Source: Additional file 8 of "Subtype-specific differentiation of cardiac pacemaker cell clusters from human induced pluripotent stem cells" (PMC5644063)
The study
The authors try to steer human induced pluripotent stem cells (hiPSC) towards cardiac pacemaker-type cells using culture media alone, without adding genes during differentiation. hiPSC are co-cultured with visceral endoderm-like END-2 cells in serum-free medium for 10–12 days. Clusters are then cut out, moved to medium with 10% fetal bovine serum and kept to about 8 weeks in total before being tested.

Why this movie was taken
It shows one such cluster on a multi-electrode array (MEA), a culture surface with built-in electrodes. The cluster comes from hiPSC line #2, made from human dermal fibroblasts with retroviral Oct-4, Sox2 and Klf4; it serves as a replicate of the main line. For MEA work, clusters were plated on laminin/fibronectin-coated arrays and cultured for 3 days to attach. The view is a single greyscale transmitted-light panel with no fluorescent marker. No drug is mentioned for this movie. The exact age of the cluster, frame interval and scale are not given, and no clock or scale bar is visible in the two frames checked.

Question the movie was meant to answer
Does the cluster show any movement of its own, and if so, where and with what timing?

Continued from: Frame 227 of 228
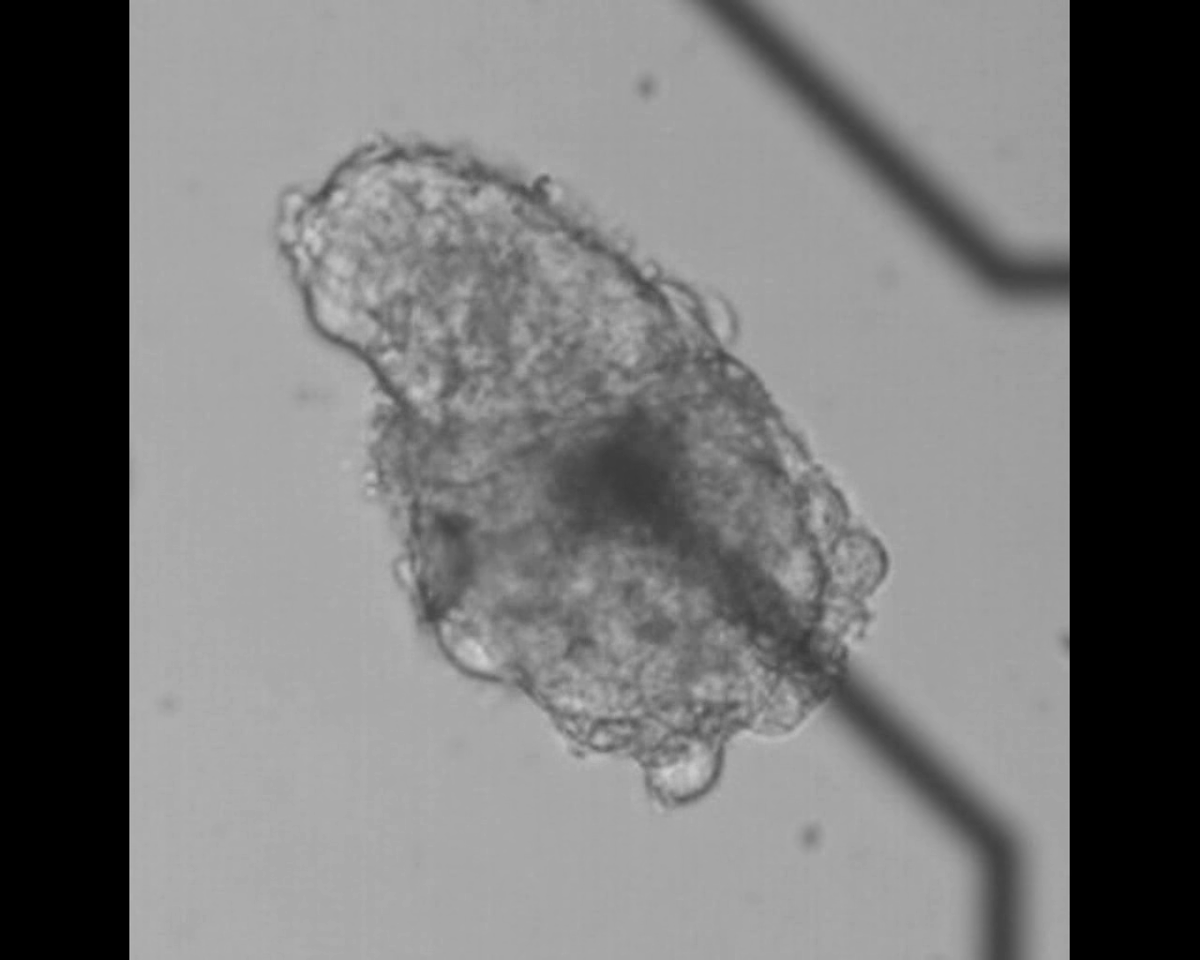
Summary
The cluster behaves as one self-exciting contractile tissue. Pacemaker-capable cells probably depolarise between beats, and gap junctions pass each action potential to neighbours. Calcium entry and release then shorten sarcomeres, while calcium removal and elastic recoil restore the resting shape. No drug is mentioned.

The movie opens with the tissue already lengthened, at frame 1, and 21 further beats follow without a gap. From frame 11 to 223, twenty cycles average 10.6 frames and none departs by more than about half a frame. Much of that scatter comes from the recording, which appears to skip one frame in about seven.

In each beat the vesicle-bearing flank draws inward and the waist narrows by about 1%, the larger lobe's free end is pushed outward by about 1.4% of the cluster's length, and the smaller lobe swings sideways toward its notched side (54, 97, 160). The long shape is brief, and with all beats overlaid it is reached about twice as fast as it is left, which favours it as the contracted state, though force was not measured. Excursion size and resting shape stay nearly constant to frame 227, without visible fatigue or detachment.

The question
Yes, the cluster moves on its own. The movie answers this clearly for movement and relative rhythm, and partly for location. Electrode leads stay fixed while the tissue deforms. Movement involves both lobes: largest beside the electrode, at the free end and at the vesicle-bearing flank of the waist, and smaller across the smaller lobe (42–43, 85–86, 159–160; return at 97–101 and 223–227). Beats recur every 10–11 frames, with the long shape lasting about three frames. Both lobes start to move within one sampled step, so the initiating site is not resolved. Without a frame interval, the rate in beats per minute is unknown. Movement alone cannot identify node-like cells, because immature hiPSC-cardiomyocytes in general beat spontaneously [PMC6990378].

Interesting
1. The tissue lengthens, and its silhouette grows by about 1%, when it probably contracts; only the waist clearly narrows. Contractile cells may run across the waist, or shorten in depth so that the cluster flattens or tilts. Confidence is high for the shape change, low for its cause. Fast side-view or volumetric imaging, then α-actinin and troponin T staining, would test this.

2. The smaller lobe trails the larger one slightly, moves more slowly and holds its displaced position a little longer. Line-by-line camera readout could explain the delay at onset, but not the slower rise or longer hold, so this lobe may be passively dragged or clear calcium more slowly. Confidence is moderate for the difference, low for its cause. In hiPSC-cardiomyocyte sheets, contraction can start at several sites while excitation spreads from one [PMC7511828], so motion order would not locate the pacemaker anyway. Fast voltage and calcium imaging, or cutting the waist, would separate these.

3. The waist crease partly fades at contraction and returns at rest (86, 97, 101). The waist may be a compliant fold, but contrast changes by a similar amount elsewhere in the tissue, so a shift in depth is as likely. Confidence is low for folding. Imaging several focal planes through one beat would decide.

